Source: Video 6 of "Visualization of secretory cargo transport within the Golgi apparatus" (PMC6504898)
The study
The authors use high-speed super-resolution confocal live imaging (SCLIM) of budding yeast, Saccharomyces cerevisiae, whose Golgi cisternae are scattered rather than stacked, to follow a newly made transmembrane cargo together with Golgi resident proteins.

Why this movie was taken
It follows a Golgi cisterna during a cargo pulse-chase. The cells are uso1-1 temperature-sensitive mutants, in which ER-to-Golgi transport is blocked at 37°C. They were held at 37°C for 15 min to make heat-shock-inducible cargo, then shifted to 24°C to release the block, and imaged. Green: Axl2-GFP, a plasma membrane protein used as cargo. Red: mRFP-Sed5, cis-Golgi marker. Blue: Sec7-iRFP, trans-Golgi network (TGN) marker. Single merged, enlarged 3D view; the coloured X/Y arrows are an orientation guide, not signal. No clock or scale bar is seen in the two frames checked. The related figure used 31 optical slices 200 nm apart every 9.5 s; that this interval applies to the movie is likely but not stated. Many file frames are repeats (about 12 distinct).

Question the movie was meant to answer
How do the amount and position of the cargo and the two Golgi marker signals behave over time in a single cisterna?

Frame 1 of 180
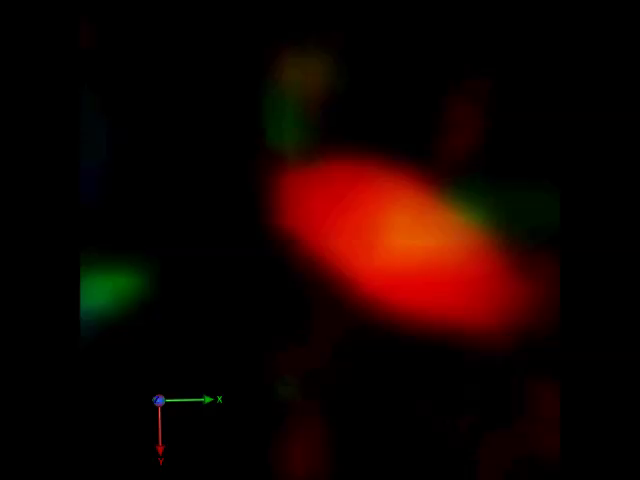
In budding yeast, each Golgi cisterna drifts separately in the cytoplasm, so a single compartment can be followed through its life. Cargo leaves the ER in COPII vesicles, and Uso1 tethers these to early Golgi membrane, where the SNARE Sed5 supports fusion. Other live-imaging work shows that cisternae mature: Sed5 is lost, probably through COPI-dependent recycling, as Sec7, the Arf1 exchange factor of the TGN, is recruited. Here the uso1-1 block held newly made Axl2-GFP in the ER, and cooling released it as a near-synchronous wave. The experiment asks whether Axl2 stays in one cisterna while the resident proteins change around it, or moves on to a separate compartment.

The cisterna is now in its cis state: mRFP-Sed5 fills it strongly and Sec7-iRFP is not detectable. It already holds some Axl2, as GFP overlaps Sed5 in an off-centre patch instead of spreading evenly, with fainter GFP against the adjoining margin. That is probably early cargo arriving, perhaps concentrated in one zone of the membrane, although one frame cannot distinguish entry from exit, and overlap through depth could mimic a shared membrane. A separate Axl2-bearing structure nearby has little Sed5 and perhaps a trace of Sec7, so it may be a later cisterna.

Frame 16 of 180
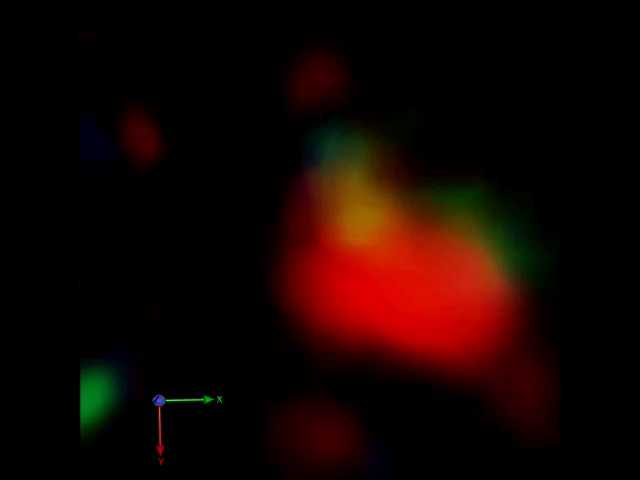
The cisterna is still dominated by Sed5 but shows its first trace of Sec7, at two separate sites that both carry Axl2. One site is the tip of a new projection where Sed5 thins out. The other, fainter, lies inside the Sed5 domain near its opposite end. In other SCLIM work, later Golgi markers first appear as small spots on Sed5-bearing cisternae and then spread over them [PMC5047698], so this is probably early Sec7 recruitment. The tip alone could be a later compartment that has come close, since a weak Axl2-bearing structure already lay there, but that would not explain the second site unless two compartments overlap in depth.

Axl2 has roughly doubled in total and now forms two zones, a strong patch at the base of the projection and a broader one reaching in from the far margin, leaving most of the Sed5-rich body with little cargo. This favours a zoned membrane over uniform mixing. New cargo arriving from the ER would explain the rise. Within one imaging interval, probably about 10 s, the old patch may also have spread or split, and rotation could contribute to its new position.

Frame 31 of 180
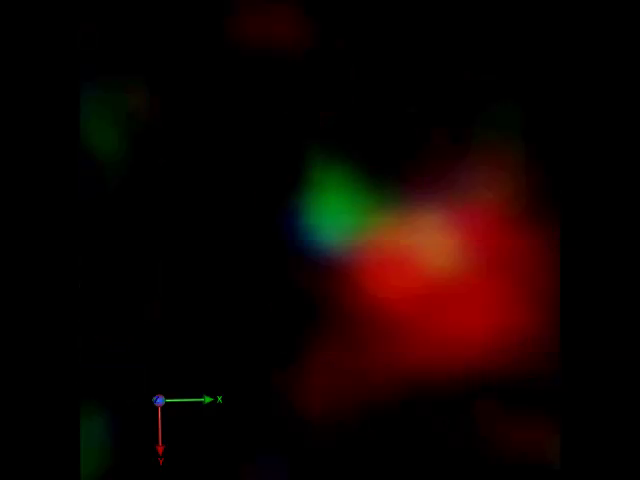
The cisterna now strengthens its Sec7 at both Axl2 zones. The end of the earlier projection holds the stronger Axl2 and Sec7, with Sec7 shifted toward the outer flank and little Sed5. The second Axl2 patch still lies inside the Sed5 domain and also carries Sec7, so cis marker, cargo and TGN marker coincide there. A faint bridge of Axl2 and Sec7 links the two zones. Sec7 on this membrane has more than doubled since the last time point, in place at both sites, which favours recruitment to a maturing cisterna over the chance passing of a TGN element. Overlap in depth could still mimic shared membrane, and a later cisterna docked at the outer end would look similar to that site alone.

Total Sed5 has meanwhile fallen by about a quarter, with the loss clearest across the body. Early Sed5 removal, probably by COPI recycling, while Axl2 stays behind and Sec7 is recruited would fit maturation. Bleaching or rotation could also lower Sed5, and one interval is not a trend.

The cargo therefore occupies both Sed5-rich and Sed5-poor membrane at once.

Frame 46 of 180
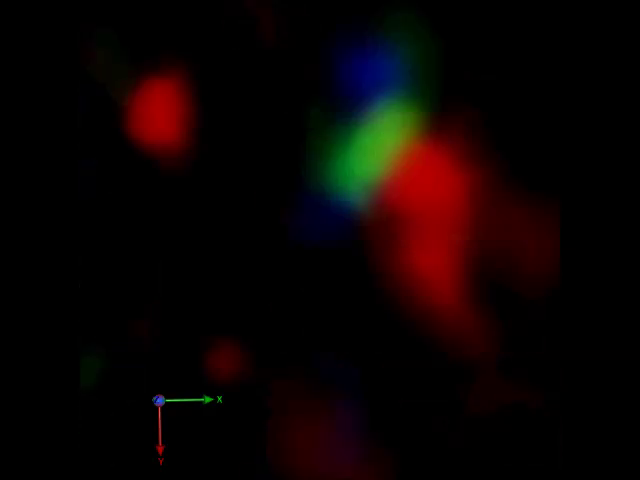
Axl2 has gathered into one compact zone against the Sed5 body, so most of the cis domain now holds little detectable cargo. The patch deep inside the Sed5 domain is gone, and the remaining overlap is a strip along the shared border. Axl2 may have moved laterally out of Sed5 membrane, or Sed5 may have been withdrawn from around it; a turn of the cisterna could contribute to both.

Sec7 still has two sites and has nearly doubled in total. They now lie at opposite ends of the cargo zone, the stronger beyond one end with faint Axl2, the weaker along the other end, joined by dim Sec7 running through the cargo. The cisterna may simply have turned, bringing its two Sec7 sites onto either side of Axl2. The outlying stronger site could instead be a TGN compartment that has drifted in, since the two cannot be matched one to one with those seen before.

The Sed5 body has narrowed, and its total is down by nearly half although its peak is unchanged. Less membrane now carries Sed5, either because it is being recycled or because the body is seen more edge-on. A bright, nearly cargo-free Sed5 cisterna nearby argues against general bleaching.

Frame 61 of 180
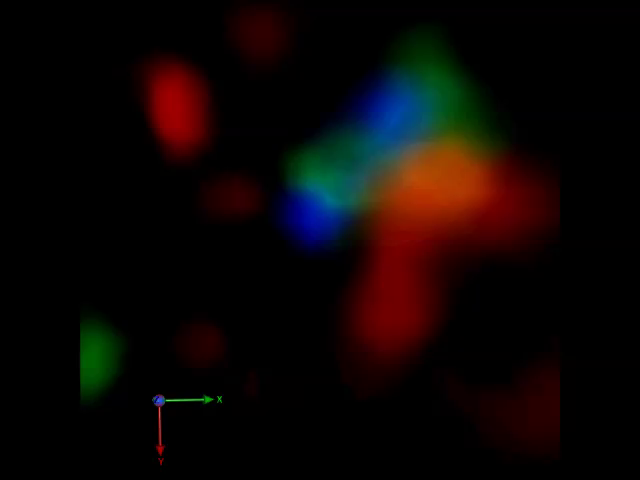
The cisterna is gaining TGN character beside its cargo. Both Sec7 sites have strengthened to about equal brightness, total Sec7 has about doubled, and a clearer bridge of Sec7 now joins them. Continued growth at two linked sites favours recruitment to one membrane. In other work, active Arf1 stabilises Sec7 on the TGN in a positive feedback loop [PMC10690275], which would suit such growth, although TGN elements moving into better view remain possible.

Axl2 has spread from its compact zone into three areas: dimmer membrane mixed with Sec7, a wedge beyond the upper Sec7 site, and a broad overlap with the near end of the Sed5 body. Total Axl2 has risen by about two thirds even though its peak has fallen, so a new load from the ER is a good candidate for the overlap with Sed5. Axl2 flowing back through continuous membrane would not by itself raise the total; a change of view or overlap in depth could contribute. The cargo clearance from Sed5 membrane was therefore temporary.

Sed5 has not fallen further overall. Its body is now drawn into a bright cargo-bearing end and a dimmer, nearly cargo-free lobe, perhaps as Sed5 membrane begins to separate.

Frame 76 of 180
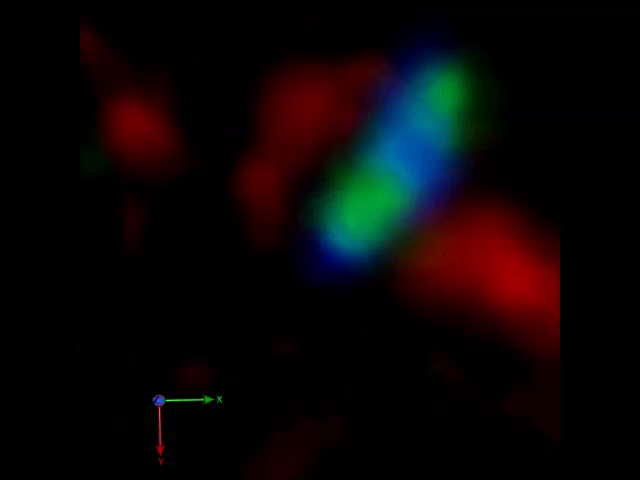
The cargo-bearing membrane is now TGN-like: more than nine tenths of the Axl2 lies on Sec7-bearing membrane, in one elongated structure almost free of Sed5. The two Sec7 sites remain joined, as they were last time, but they are now unequal: the upper one has spread toward the middle and dominates, and weaker Sec7 reaches both ends. This favours Sec7 assembly across one maturing cisterna, although two TGN elements could have fused or aligned.

Axl2 has condensed into a large bright zone near one end and a smaller one near the other, with Sec7 strongest between them. Its total is only slightly higher, so this is mainly redistribution. Cargo is still zoned within Sec7 membrane, and shows no sign of having left yet.

The broad Axl2-Sed5 overlap has shrunk to a faint trace at the nearest Sed5 edge, probably within about 10 s. A bright Sed5 body remains beside the cargo, partly outside the view, while its cargo-poor lobe is no longer seen. Sed5 membrane may have separated as the cargo zone matured, or Axl2 may have passed from a distinct cis cisterna into the TGN. Dimmer Sed5 elements on the other side could be released fragments or neighbours.

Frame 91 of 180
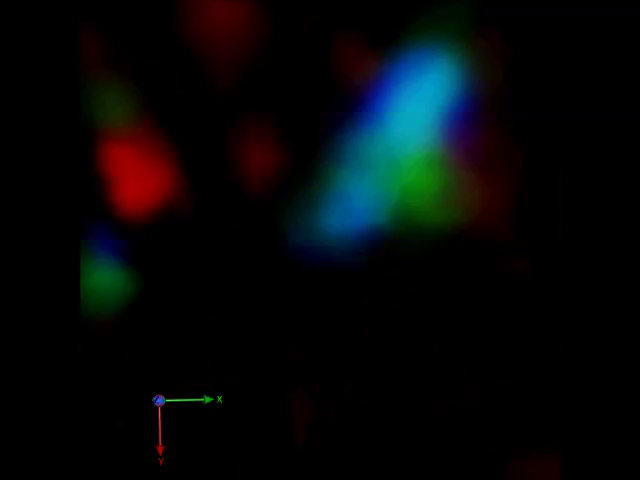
The cisterna has moved further into its TGN state while keeping its cargo. Total Sec7 has risen by about a third and total Axl2 by about a fifth. Sec7 now brightens along most of the elongated structure and overlaps Axl2 strongly, above all at the upper end, where their peaks coincide instead of lying side by side within shared membrane as they did last time. Axl2 and Sec7 therefore mix more than before, either because cargo spread through the membrane or because Sec7 was recruited onto cargo-rich zones.

One Axl2 zone on the side facing the former Sed5 body still has little Sec7, and its outer edge grades into faint Sed5. This could be the last part to mature, or a site where cargo is still arriving; an exit domain is also possible.

The bright Sed5 body beside the cargo is gone, leaving only a dim remnant, while the neighbouring Sed5 cisterna is bright, so bleaching is not the cause. Sed5 may have been recycled, but the body reached the edge of the view and may simply have drifted away. A separate Axl2- and Sec7-bearing compartment has appeared near that neighbour.

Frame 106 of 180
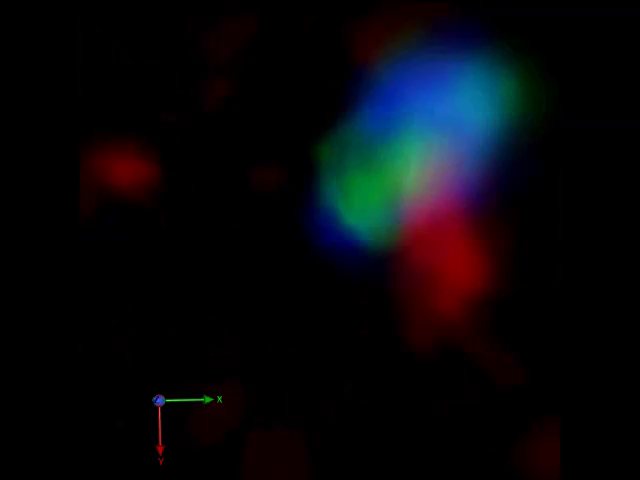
The TGN-state cisterna has sorted its contents into zones again, although nearly all the Axl2 still lies on Sec7-bearing membrane. Sec7, about a third higher in total, dominates the broad upper end, where Axl2 is strong only toward the outer flank. Most cargo sits in the lower arm, where Sec7 has weakened around the cargo and persists best at the far tip. Axl2 may have moved laterally within continuous membrane while Sec7 redistributed, or the cisterna may have turned and separated zones that had overlapped in depth. Total cargo is unchanged, so there is no sign of bulk exit.

A strong Sed5 body again adjoins the cisterna. The earlier loss of Sed5 therefore cannot be taken as recycling: the body may simply have moved out of view, although this could be another cis cisterna. About half of its bright area overlaps the Sec7 membrane and about a third also carries Axl2, while its far end is nearly cargo-free. So wide a triple overlap suggests Sed5 membrane lying across the TGN-like structure or still connected to it; a simple end-to-end contact would overlap less. Projection through depth cannot be ruled out. The distant Sed5 neighbour has dimmed, making it a weaker control for bleaching.

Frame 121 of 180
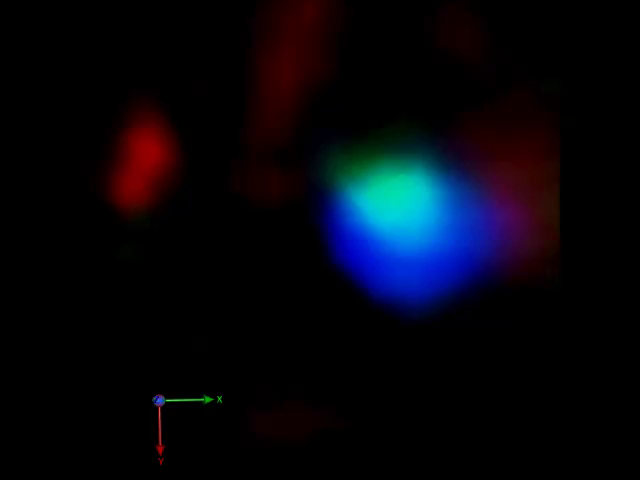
The cisterna is now at its most TGN-like so far: Sec7 has brightened through a compact, rounded body, and nearly all the Axl2 lies within or against it. The elongated form with its Sec7-poor cargo arm has gone. Axl2 forms one bright zone on one side of the Sec7 domain, with a faint fringe just beyond it, while the opposite side is Sec7-rich and almost cargo-free. The membrane may have rounded up as Arf1-linked recruitment spread Sec7 onto the cargo-rich arm. An elongated cisterna turned end-on would also look shorter, brighter and more mixed, so greater intensity need not mean more of either protein.

Axl2 covers less area but is brighter, so it seems concentrated rather than exported, although some loss cannot be excluded.

The strong adjoining Sed5 body is missing again, leaving dim Sed5 that slightly overlaps the Sec7 flank. Since the distant Sed5 neighbour has brightened, bleaching is unlikely. Because Sed5 returned after its previous loss, separation or drift fits as well as recycling.

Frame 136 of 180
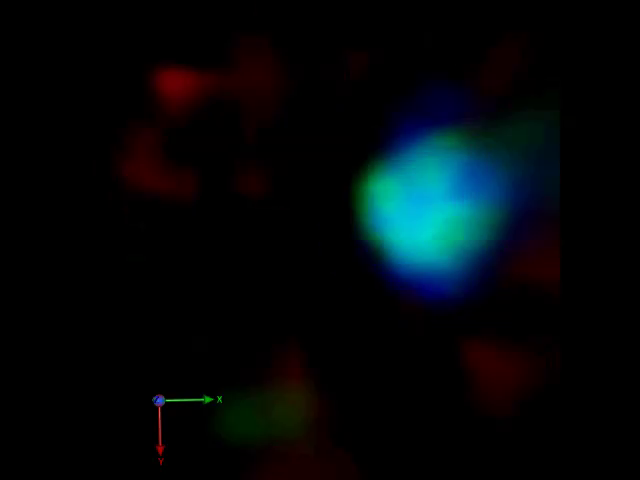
The cisterna is TGN-like through most of its volume, but Sec7 has begun to fall while Axl2 spreads across the Sec7 body. Total Sec7 is about a quarter lower, its first drop after rising at every earlier interval, so recruitment may have passed its peak; one interval does not settle this.

Cargo reaches most of the formerly cargo-free half, and its match with Sec7 is the closest so far, although a Sec7-rich, Axl2-poor pocket and dim Sec7 margins at both ends remain. Axl2 peaks at several sites around the body, which may be the start of sorting into separate domains, but a turn that brings the cargo side face-on would also look like spreading. Total Axl2 is as high as it was before its dip last time, so bulk export has not occurred. Faint Axl2 with some Sec7 extends beyond one flank, but no carrier is seen separating.

The slight Sed5 overlap at the Sec7 flank is gone, leaving dim Sed5 nearby. The distant Sed5 neighbour has also dimmed and broken into patches, so bleaching or focus is harder to exclude here. A faint Axl2 structure with some Sed5 has appeared well away, probably another cisterna.

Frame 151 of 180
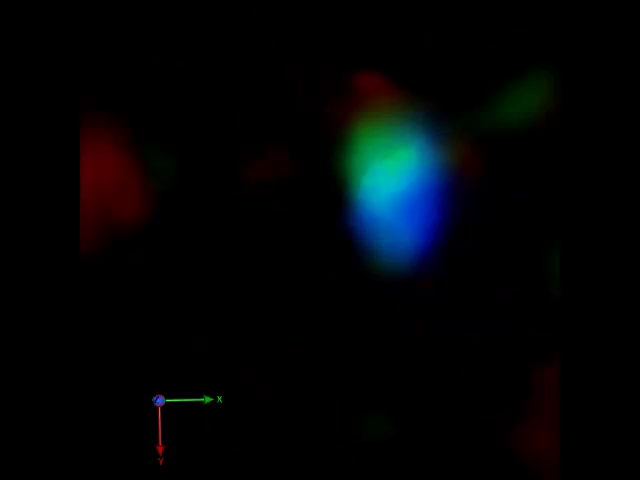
The TGN-state cisterna has shrunk and lost signal from both markers: total Axl2 is down by nearly half and total Sec7 by about two fifths, over an area about half as large, with little change in peak brightness. This is the clearest fall in cargo so far and would suit the start of export, but because both signals fall together, a turn to an edge-on view could also explain it.

The contents have separated again. Axl2 is concentrated at the upper end, where Sec7 is weak at the outer edge, while Sec7 dominates the lower body and one flank, with only modest Axl2. The even spread of cargo seen last time was therefore temporary, or came from viewing the cisterna face-on. Axl2 may be gathering into a domain before export, perhaps with adaptor or coat proteins, none of which are labelled here.

A small, faint Axl2 structure without detectable Sec7 now lies off the side where diffuse Axl2 extended before, and a barely detectable thread of Axl2 reaches from the body toward it. It could be a carrier or tubule drawn out from the cisterna, but detachment was not seen and it may be a neighbour.

Sed5 touches the cargo-rich tip with little overlap, probably from another cisterna, since the body itself shows almost none.

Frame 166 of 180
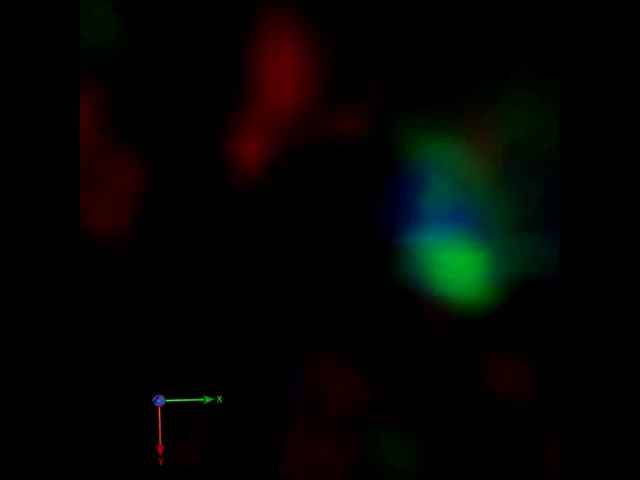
The cisterna is losing its TGN character, and Axl2 has not left with Sec7. Total Sec7 has fallen by a further three fifths and its peak by half, its third drop in a row, while total Axl2 is unchanged. In other work, Sec7 compartments shrink as clathrin peaks and carriers form, then disappear by fragmentation [PMC6703704], so this fits late TGN breakdown. Bleaching of Sec7-iRFP is less likely, because Sec7-iRFP stayed bright for many more time points in a companion wild-type recording, although exposure there may differ.

Most cargo now fills a bright, compact zone at the lower end. Sec7 is strongest just above it, along its inner border, and falls to about a third of its peak within the zone. This may be a cargo domain being prepared for export. The cargo-rich end was the opposite one last time, so either Axl2 moved through the membrane, the cisterna turned, or a separate Axl2 compartment arrived.

Axl2 has not recovered from its drop last time and stays at just over half its earlier level, although it covers more area. Weaker Axl2 overlaps the remaining Sec7 and spreads diffusely along the outer flank, where some cargo may be leaving, but no carrier is seen detaching. Bright Sed5 elements lie well apart, so general loss of focus is unlikely.

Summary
In budding yeast, separate Golgi cisternae receive cargo from the ER and are thought to mature as resident proteins are exchanged. Here, release of the uso1-1 block let newly made Axl2 enter the Golgi. Times assume 9.5 s per distinct time point; amounts are summed display intensities, so only large changes count.

At the start (frame 1), Sed5-rich, Sec7-free membrane held some Axl2. By about 10 s (frame 16), Axl2 had doubled and faint Sec7 appeared at two Axl2-bearing sites, one inside the Sed5 domain. Sec7 then rose at every interval to a peak near 76 s (frame 121), while Sed5 fell to less than half by 28 s and returned beside the cargo at 66 s before fading. Sec7 fell at each of the last three intervals, ending near a fifth of its peak at about 105 s (frame 166), while Axl2 remained at just over half its 86 s level. The order fits maturation around retained cargo, probably driven by Sed5 recycling and Arf1-linked Sec7 recruitment, though neither process was seen directly. The gap between Sed5 and Sec7 peaks, about 65–75 s, agrees with the 88 ± 34 s reported in wild-type cells [PMC5047698], although Sed5 was already high when imaging began.

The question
The movie answers this largely. The markers change in order: Sed5 is highest in frames 1–16, Sec7 is first seen in frame 16, peaks in frame 121 and is weak in frame 166. Axl2 first overlaps part of the Sed5 domain, lies between Sed5 and Sec7-bearing membrane at frame 46, and is almost wholly on Sec7 membrane in frames 76–151, zoned at most times. Its amount rises about fourfold to a plateau in frames 91–136, with a dip at 121, then halves by frame 151 and stays there. Some export is plausible, but no carrier was seen detaching. Sec7 growing at sites that share Axl2 and Sed5 (frames 16–31) favours a single maturing cisterna. Against this, a strong Sed5 body returns at frame 106, and transfer between adjoining cisternae, overlap in depth or rotation remains possible.

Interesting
1. Sec7 begins at two separate Axl2-bearing sites, one still inside Sed5 membrane (frames 16–31), and the two grow and stay linked through frame 76. Recruitment might nucleate at several sites and spread, as spots of later markers do in other work, or TGN elements might fuse. Confidence is moderate for two sites, low to moderate for the mechanism. Faster imaging with an Arf1 marker, plus photoconversion of one Sec7 patch, could separate recruitment from fusion, allowing for Sec7 exchange with the cytosol.

2. Axl2 gathers at the Sed5 border, away from the peaks of both markers but with weak Sec7 running through it (frame 46). This could be an intermediate, medial-like zone, or cargo crossing between compartments. Confidence is moderate for the zone, low for its identity. A medial marker such as Gnt1, and photobleaching Axl2 in one zone to see whether it refills from the other, would test it.

3. Axl2 outlasts strong Sec7 in a compact zone (frame 166), after total Axl2 halved and a faint Axl2 structure appeared beside the cisterna (frame 151). This may be a domain preparing carriers. Confidence is low to moderate for export, low for the domain, since only the last time point shows it and a separate Axl2 compartment could have arrived. Longer imaging with clathrin, adaptor or exomer markers, and in mutants lacking them, would test this; an unbleached Sec7 control in the same cell is needed.

